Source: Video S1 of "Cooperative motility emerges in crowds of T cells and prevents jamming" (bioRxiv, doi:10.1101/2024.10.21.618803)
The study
The authors film mouse T cells moving in narrow microfluidic channels, where cells cannot overtake each other, and compare their motion with computer simulations and with another immune cell type.

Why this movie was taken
It is the basic example of the single-lane assay. Primary lymph node T cells from Lifeact-GFP x nTnG mice were activated with anti-CD3/CD28, cultured with IL-2 and used on day 4. They were loaded into straight, fibronectin-coated PDMS channels (6 µm wide, 5 µm high) without added chemokine. Grey, F-actin (Lifeact-GFP); blue, nuclei (tdTomato); light background. Channels run horizontally. Left panel ("all cells"): the recording. Right panel ("single cell (sc)-tracks"): the same recording with circles on extracted single-cell tracks, meaning cells not touching another cell for at least 5 min. The meaning of the different circle colours is not stated. Widefield, 20x objective, one image every 20 s; printed clock 00:01:00 to 01:30:00. Scale bar 40 µm.

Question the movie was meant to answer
How do T cells move in single-lane channels, both alone and when near or touching other cells?

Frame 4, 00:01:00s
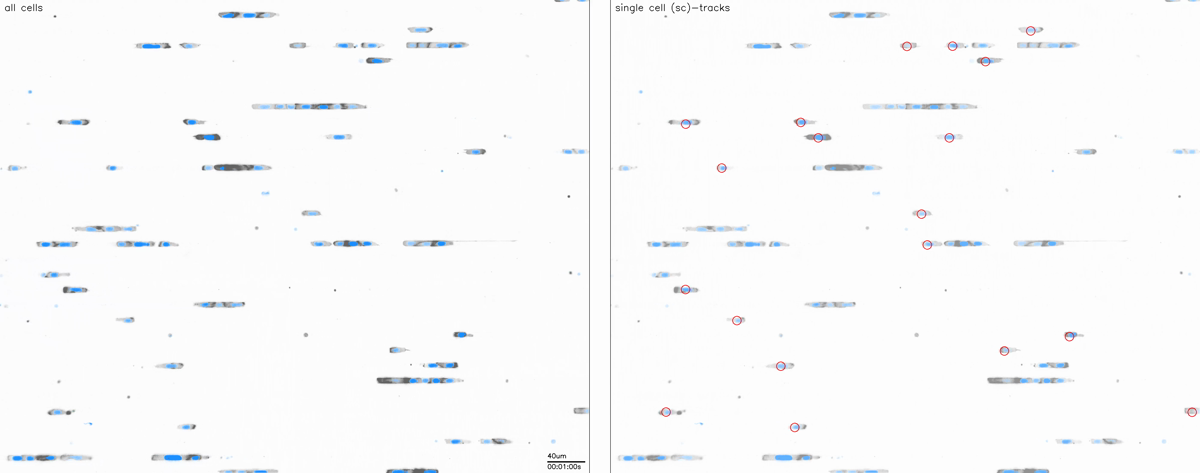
Activated T cells crawl here as amoeboid cells squeezed into lanes about one cell wide, so neighbours can meet, follow or block each other but cannot pass. In confined T cells generally, actin polymerises at the leading edge and flows rearward, while myosin II contracts the back, often drawn out as a uropod. Force reaches the walls through friction or adhesion, here on fibronectin. With no added chemokine, each cell probably sets its own polarity, so the assay asks how a lone cell's speed, persistence and turning change once it touches another.

At the start, the population is already mixed. Solitary cells, many of them circled as single-cell tracks, share the lanes with trains in which several nuclei sit in a row within almost continuous F-actin, the longest roughly 120 µm. Many lone cells are elongated, and some have one blunt end and one thin end, as expected of a polarised cell with its front opposite a uropod, though a still cannot prove direction. Lifeact is often stronger at the cell ends, suggesting cortical or protrusive actin, but its level varies widely between cells, perhaps from reporter expression or cell size. Whether the trains formed by collision, arrived together during loading, or include recently divided cells is not yet known.

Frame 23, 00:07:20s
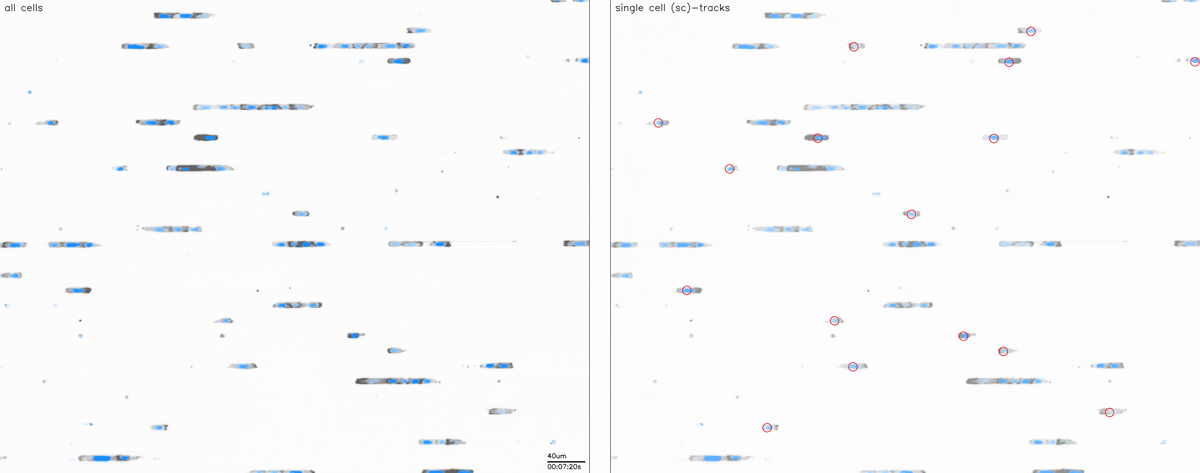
The T cells are assembling their trains by collision, which partly settles the earlier question. In one lane a right-moving cell meets a hovering cell that has just turned back toward it. They touch by about 06:20, and for the next minute the pair makes little net progress, as expected if opposed actin fronts push against each other. Elsewhere, a left-moving group catches a lone cell that had slowed and turned back.

Contact does not simply halt migration. The longest train travels left at about 10 µm/min, and two three-nucleus trains move right at roughly 11-13 µm/min. Aligned polarity could allow this, with each cell pulling its own weight or some cells pushing others; nuclear positions cannot distinguish these. Opposite directions in different lanes rule out a flow shared by all lanes, and cells approaching each other within one lane argue against passive drift inside it.

Solitary cells vary more: some cover 16-18 µm/min, while others hover or reverse, suggesting unstable polarity. One group also splits near the end, so at least some contacts are reversible.

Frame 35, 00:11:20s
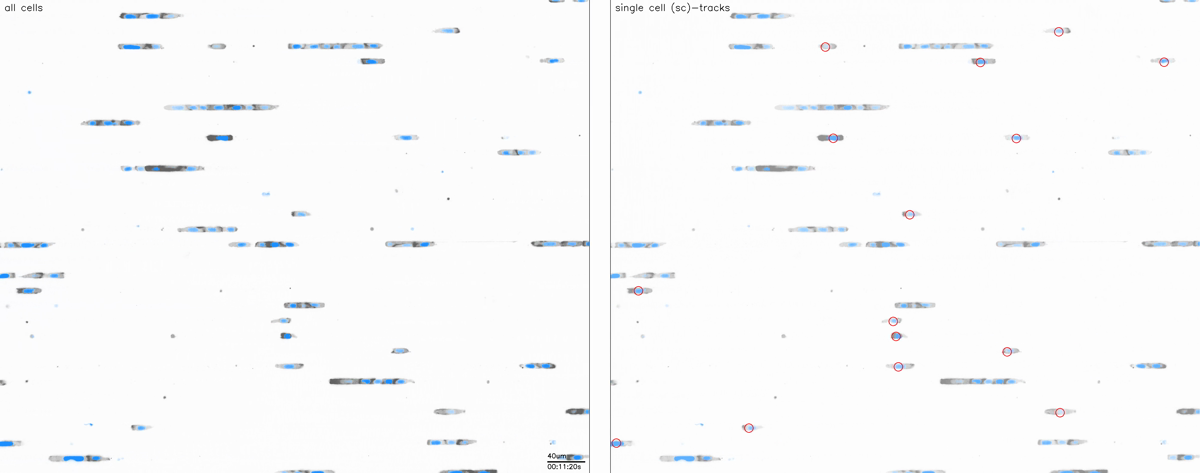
Head-on meetings between T cells now show two outcomes. In one lane a left-moving train meets a lone cell approaching at about 14 µm/min. The train stalls at the contact while its rear keeps advancing for about 40 s, so the joined group shortens, as expected if opposing fronts compress the cells between them. In another, a lone cell meets a longer left-moving train at about 09:20, then reverses and travels left ahead of it, while the train barely changes pace. The lone cell may have been pushed, or may have repolarised on contact.

Contact is not required for turning, though: one isolated cell moves about 20 µm, reverses and returns to its start, so chance reversal remains possible.

Trains also loosen at the front. In a middle lane the leading cell detaches around 09:00, then slows, and its followers nearly close the gap. This suggests weak cell-cell adhesion, with speed differences making and breaking groups.

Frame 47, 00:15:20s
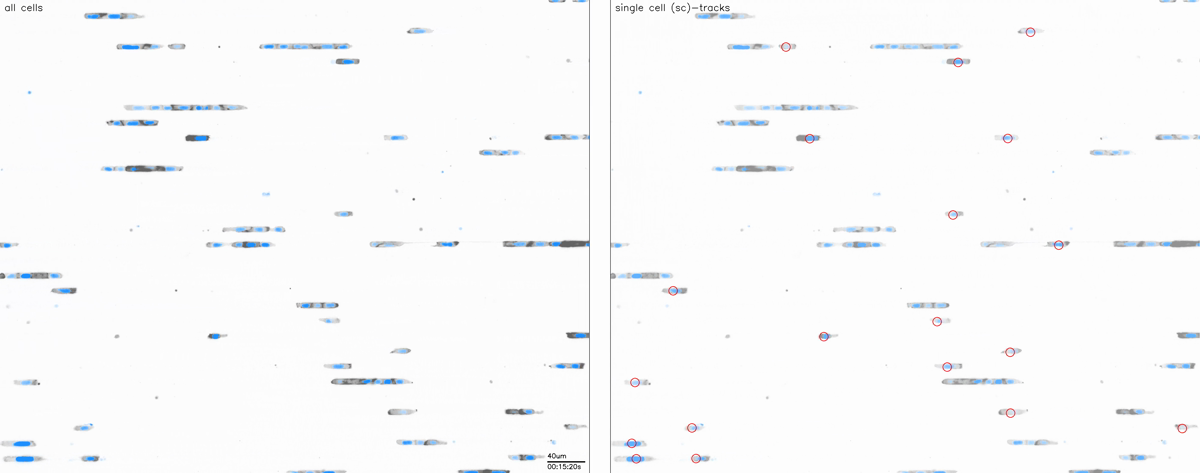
The T-cell trains keep breaking and reforming, and this interval hints that contact affects speed. In the crowded middle lane, the front of a left-moving group separates from its followers around 12:00 and nearly stops. Once they close the gap near 14:00, it advances at roughly 13 µm/min, similar to its pace before separating. Pushing from behind or contact-stabilised polarity could explain this, but one example could be coincidence.

Ahead of it, a rear cell breaks away from its partner after 13:20 and heads right at about 14 µm/min, so groups can also split when a member repolarises. Near the bottom, another train splits by 14:20 as its rear cell lags and then turns right.

The longest train pauses until about 12:40, then moves left and lengthens slightly, its front outpacing its rear.

Contact is not needed for fast movement: one lone cell holds about 19 µm/min leftward throughout. Another reaches the thin tail of a nearly stationary train around 14:00, then draws back, leaving a gap of about 6 µm.

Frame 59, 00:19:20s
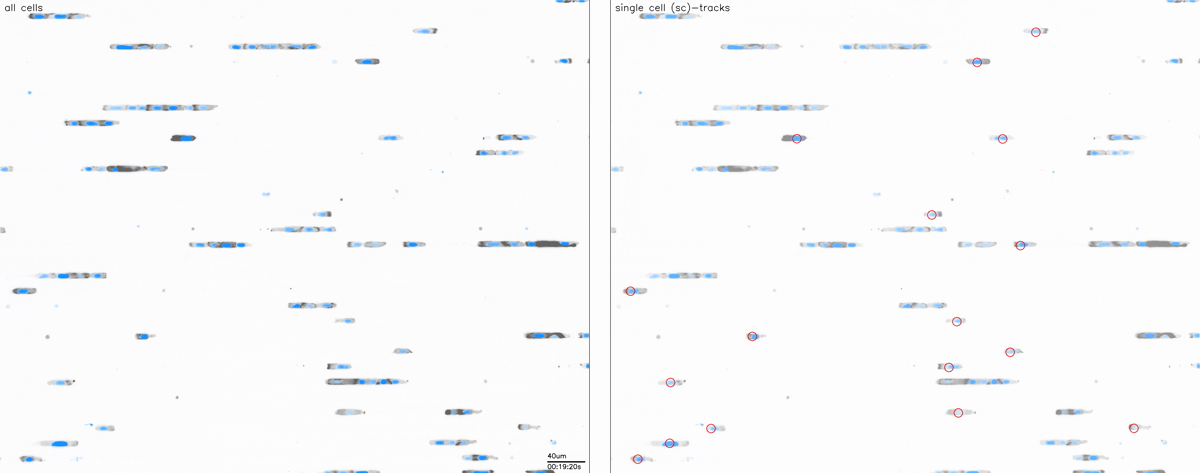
The T cells keep exchanging partners without losing movement, so these trains look like temporary associations. In the right-hand group of the crowded middle lane, the leader first runs ahead of the second cell, which sits closer to the darker rear cells around 16:40. The leader then pauses until about 18:20 while the second cell keeps moving left and closes up with it, and by 19:20 the whole group advances again. Weak adhesion plus changing individual speeds could explain this.

Near the top, the lone cell that had drawn back joins the train ahead by about 16:40. The enlarged group then advances only about 4 µm/min, so a follower does not necessarily boost speed.

The cell that recently broke away rightward reverses after about 16:00 and heads left at roughly 13-17 µm/min, when about 22 µm still separates it from the oncoming train. Spontaneous repolarisation is plausible, although a faint thread in the gap leaves contact through a thin process possible.

Other three- or four-nucleus trains sustain 12-14 µm/min rightward, while one isolated cell still covers about 19 µm/min leftward.

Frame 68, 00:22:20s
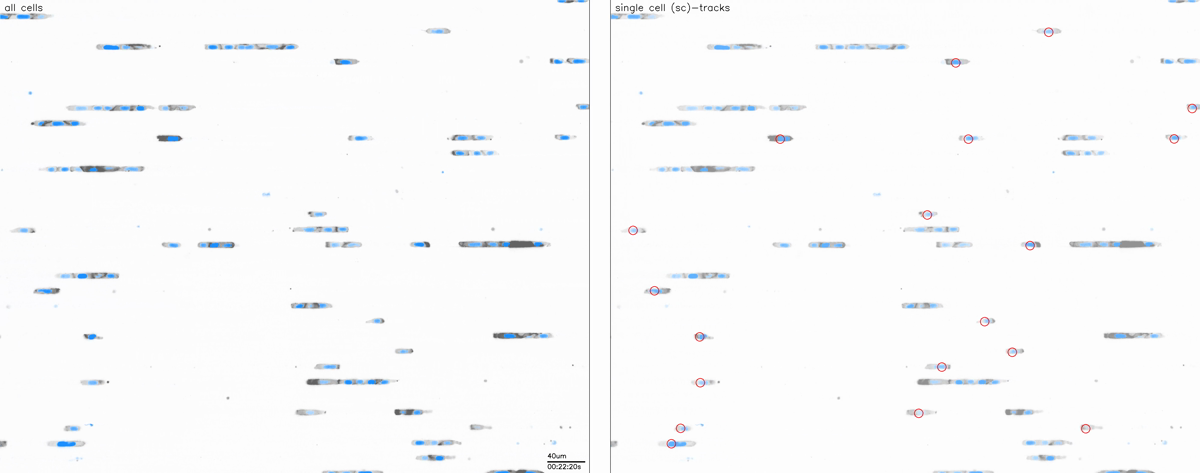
The T cells' polarity stays changeable even without visible contact. In the crowded middle lane, the lone cell that had turned left pauses around 20:20-20:40, then heads back right at about 13 µm/min. It turns with gaps of roughly 20 µm to the pair ahead and 50 µm to the train behind, and Lifeact brightens at its new front, as expected if the actin-rich leading edge is rebuilt at the opposite end. This favours spontaneous repolarisation, at least for this turn.

Trains still break where speeds differ. The longest one stretches as its front keeps moving while its rear nearly stops, then splits between 22:00 and 22:20, consistent with weak adhesion giving way.

In a lower lane, a left-moving group slows from about 12-13 to 7 µm/min as a follower closes on it around 20:00, then speeds up to roughly 15 µm/min. Because the group only regains its earlier pace, pushing or contact-stabilised polarity is possible but a brief pause of its own explains it equally well. A lone cell elsewhere holds about 18 µm/min, so contact is not required for speed.

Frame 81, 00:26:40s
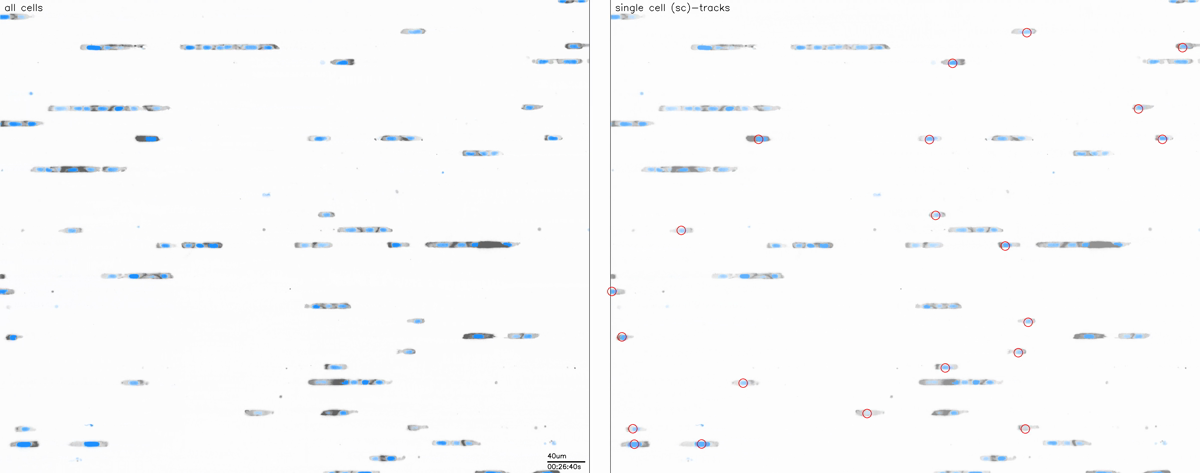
A head-on collision turns a T cell around here, and it probably repolarises rather than simply being pushed. In the crowded middle lane, the right-moving lone cell meets the left-moving train by 23:40. Over the next minute it moves back at about 6-7 µm/min, close to the train's pace, so pushing may contribute at first. It then pulls ahead at roughly 17 µm/min, trailing a thin rear, and by 26:40 a gap of about 17 µm has opened. A pushed cell could not outrun its pusher, so it must be crawling under its own front. The train barely slows, perhaps because several aligned cells outweigh one.

Contact remains optional for turning: near the top, an isolated cell drifts left, then reverses.

In a lower lane, a dark leader breaks from nearly stationary followers around 26:00 and accelerates from about 3 to 13-15 µm/min, so followers are not needed for speed. The longest train, split earlier, closes up again by 26:40. Another long train hardly moves, possibly because its members' polarities oppose.

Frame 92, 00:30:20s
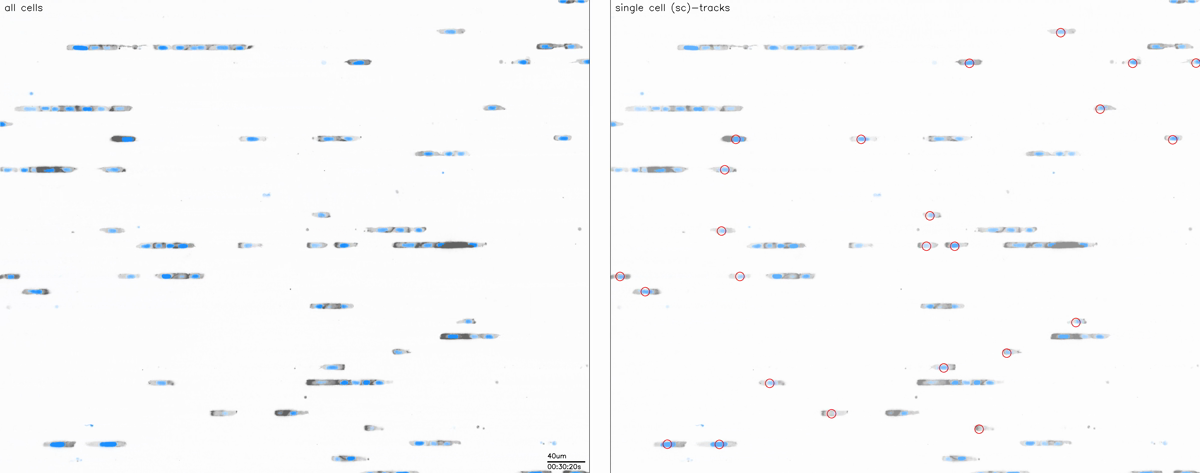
The T cells again break up and reform trains as individual cells turn or change speed. In the crowded middle lane, the leading pair separates by about 28:00: its front cell continues left at about 16-17 µm/min, while the rear cell reverses and heads right. By 30:20 that cell has turned left again, with only about 7-11 µm between it and the cell behind. No contact is visible, though a thin process or brief touch could be missed.

Isolated cells also turn, favouring spontaneous repolarisation. One goes about 18 µm left, then comes back from around 29:00. Another slowly reverses as its thin end switches sides, consistent with a uropod re-forming opposite a new front.

In a lower lane, the dark leader's escape is brief. It slows to about 5 µm/min, and followers moving at about 16 µm/min catch it by 28:40. The joined group then advances at about 8 µm/min, as expected if followers push while the slow leader holds them back, although spontaneous speed changes remain possible.

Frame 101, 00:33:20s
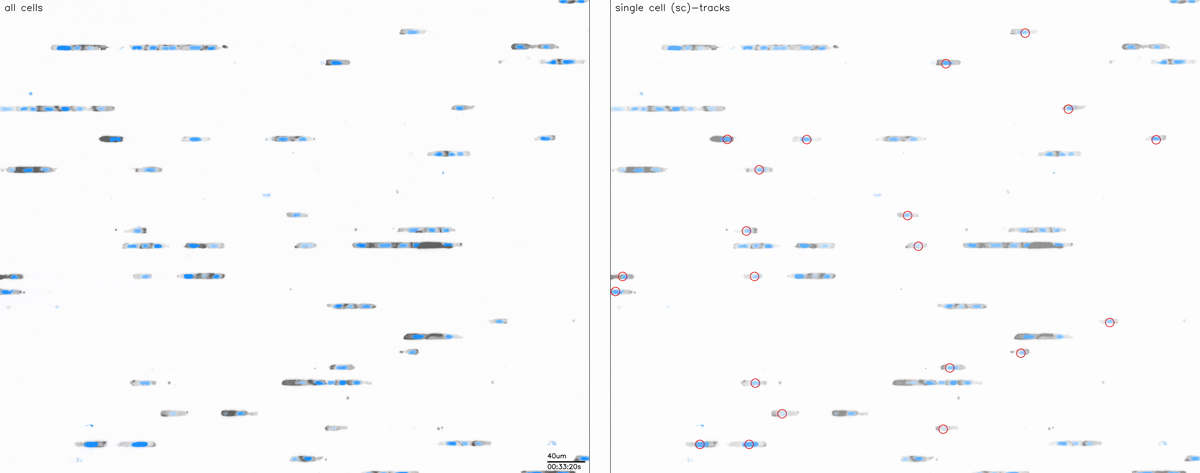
The T cells combine both turning modes here: they reverse in open channel and stall when they meet. In the crowded middle lane, a lone cell heads right from about 30:40 without visibly touching another cell, with Lifeact concentrated at its leading end, and contacts the left-moving train between 32:40 and 33:00. Its nucleus then stops advancing, and its distance to the train's nearest nucleus falls from about 30 to 23 µm, as expected if opposing fronts compress the cells. The cell ahead of it drifts left, right, then left again without visible contact, and Lifeact switches to its left end with the last turn, another sign of weak polarity.

Near the top right, a right-moving and a left-moving cell also meet head-on by 32:40 and stay joined, with only slight net leftward movement.

Contact need not slow cells. In a lower lane, an apparently two-nucleus group moves left at about 18-20 µm/min, matching the lone cell ahead at 17 µm/min. Aligned polarity probably lets joined cells crawl as fast as solitary ones, whereas opposed polarity stalls them. Cells approaching each other within one lane again argue against passive drift.

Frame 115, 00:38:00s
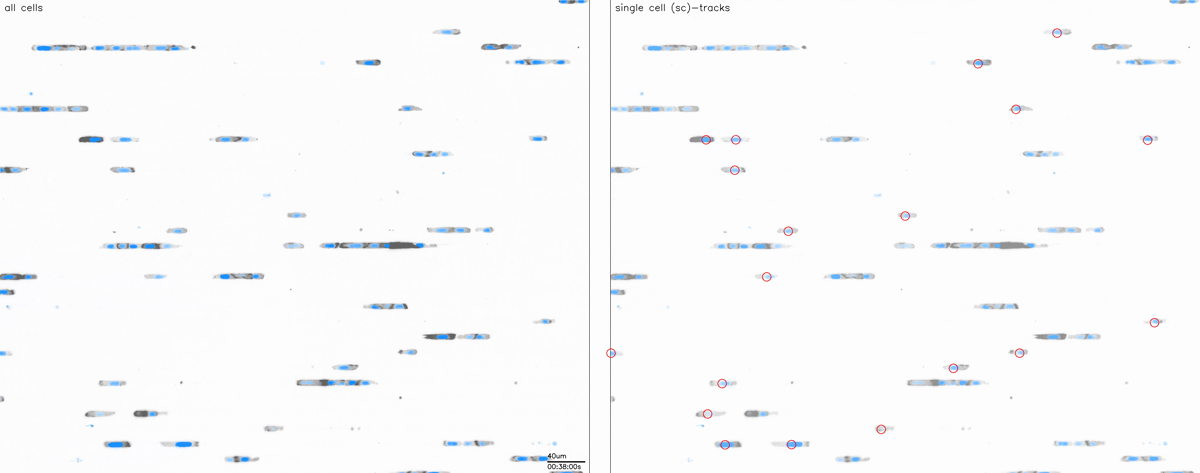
The T cells keep sorting themselves by speed and polarity. In the crowded middle lane, the front cell of the left-moving train pulls ahead at roughly 18 µm/min between 34:00 and 35:40 and nearly or actually touches the hovering lone cell by 36:20. It then moves back at about 7 µm/min and rejoins the slowly advancing train by 38:00. This could be contact-induced repolarisation, or a chance reversal. Farther left in this lane, one pair separates, but its members catch slower cells ahead and merge with them into a longer group.

Spontaneous turning continues. In a lower lane, an isolated cell drifts about 18 µm left, then returns right from around 35:40 at roughly 10 µm/min. Its thin end switches sides, consistent with the uropod re-forming behind a new front.

The fast two-nucleus group still runs left at about 20 µm/min, narrowing its gap to the lone cell ahead (about 17 µm/min). Joined cells can therefore match or exceed solitary speed, whereas the long train beside the turning cell creeps right at only 3 µm/min, perhaps because its members' polarities oppose.

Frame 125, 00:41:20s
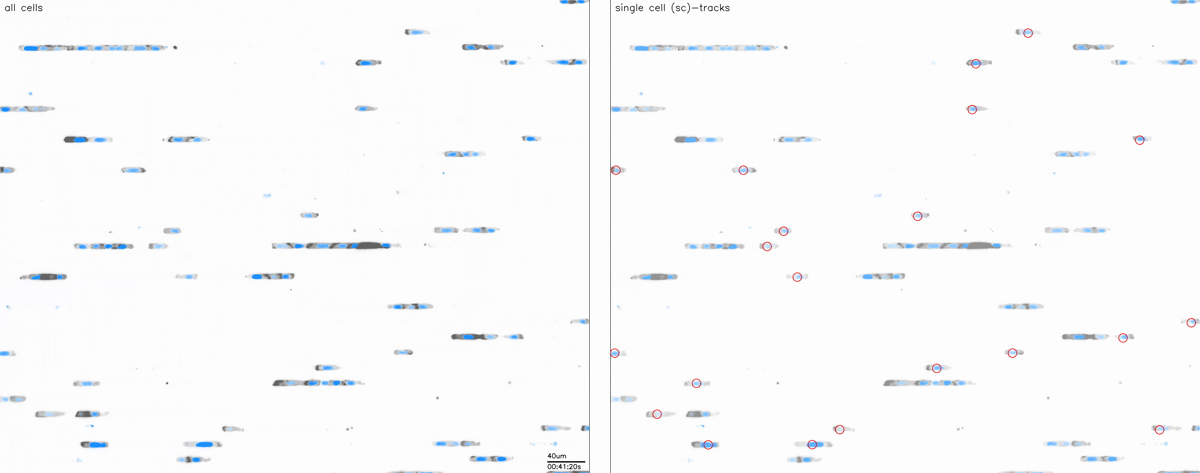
The T cells' trains are again gaining and losing members, and a hovering cell barely hinders one that catches it. In the crowded middle lane, the lone cell inches right until about 39:00, then shifts left across open channel and pauses. The left-moving train closes in and reaches it by 40:40. The train's nuclei keep close to their earlier pace (about 10 µm/min) and the joined cell moves left too, so it may be pushed or crawling itself.

Farther left in this lane, the rear cell falls behind its group and becomes a single-cell track by 39:40. Near the top right, a group stretches at both ends and then ruptures by 41:20, as expected if members with opposed polarity pull apart a weak contact.

Spontaneous turning continues: an isolated cell drifts slightly left, then heads right after 40:20 at roughly 13 µm/min. The fast group in the lower lane still moves left at about 17-18 µm/min, now roughly 12 µm behind the lone cell ahead, so joined cells continue to match solitary speed.

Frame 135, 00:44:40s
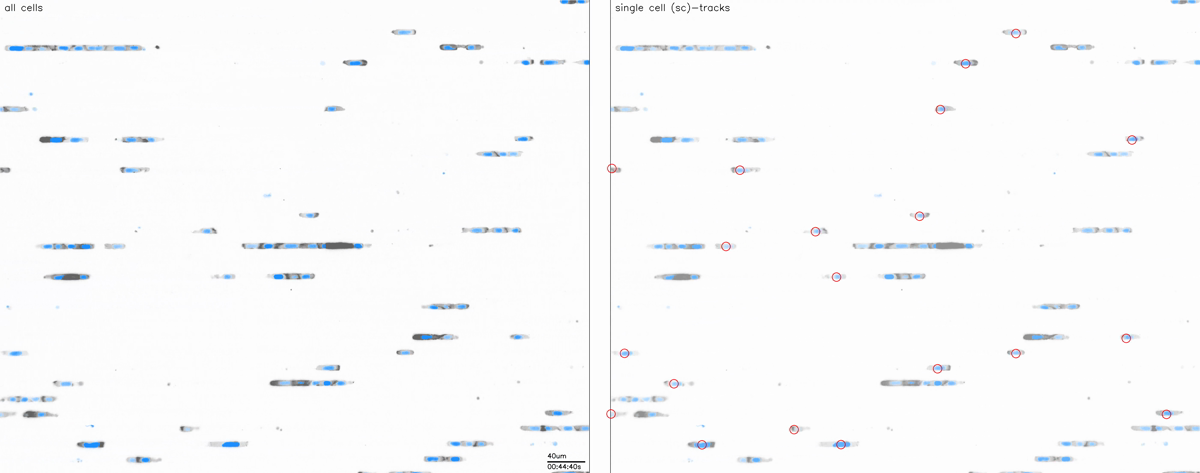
The T cells' isolated members prove rhythmic: at least five reverse around 43:00, none visibly touching another, and several have been swinging back and forth since early in the recording with a steady period of their own, about 5 µm-scale swings every 5 min in one cell and wider swings every 7 or 9 min in others. Each now travels about 8-20 µm one way and largely returns. Their different periods make the near-synchrony here coincidental and argue against a shared drive, and the opposite senses against a shared flow. In one, the thin end switches sides and Lifeact brightens at the new front; in another, Lifeact concentrates at the former thin rear, as expected if the actin-rich front is rebuilt opposite a new uropod. An internal polarity oscillator is a plausible guess.

Turning may also stall trains. In a lower lane, a left-moving train's front advances until about 43:00, then slips back roughly 6 µm. With the rear already farther in, the train ends shorter. No blocker is visible ahead, so the leader has probably lost or reversed polarity.

Contacts can be durable: the middle-lane train keeps its recently joined cell, and their nuclei move left together at 9-10 µm/min. The fast two-nucleus group, at about 16 µm/min, has nearly closed on the lone cell ahead.

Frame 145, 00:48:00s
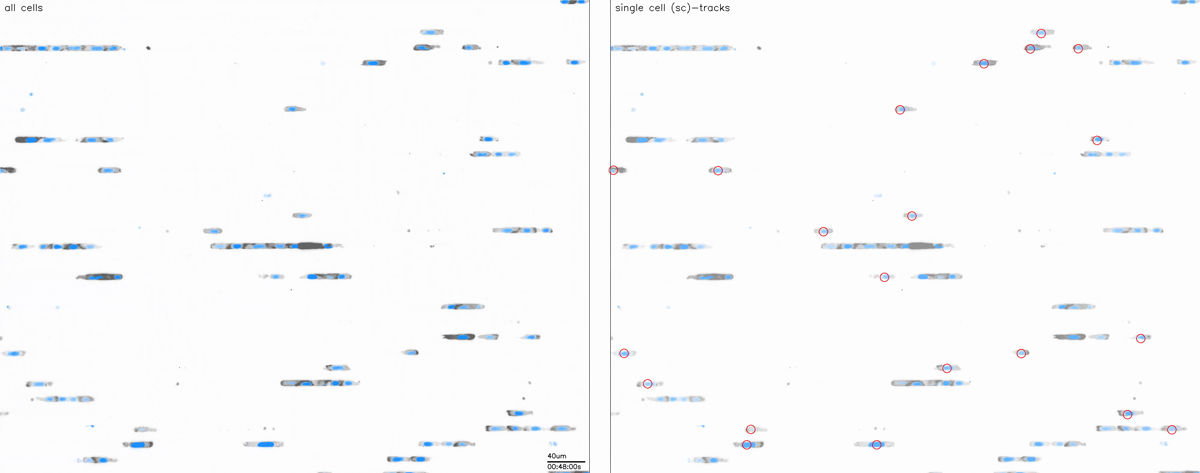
The T cells again switch partners as individual speeds and polarities diverge. In the lower lane with the dark-ended pair, the paler leader loosens from its darker follower by 46:20, yet both keep moving right at about 12-13 µm/min, so parting needs only a small speed difference. A lone cell approaching them drifts left about 10 µm, then turns and runs right at roughly 15 µm/min. The gap never visibly falls below about 20-25 µm, favouring spontaneous repolarisation over a collision. Another isolated cell, above the long middle train, goes about 12 µm right, then back left, while a third gathers Lifeact at its right end around 46:20 before turning that way, consistent with a new actin-rich front.

At the left of the crowded middle lane, the lagging cell rejoins its group by 46:20, but the front cell breaks away by 47:00. Near the top right, a pair splits as its left member pulls away at about 10 µm/min. The fast two-nucleus group leaves the field, so the outcome of its chase is unknown.

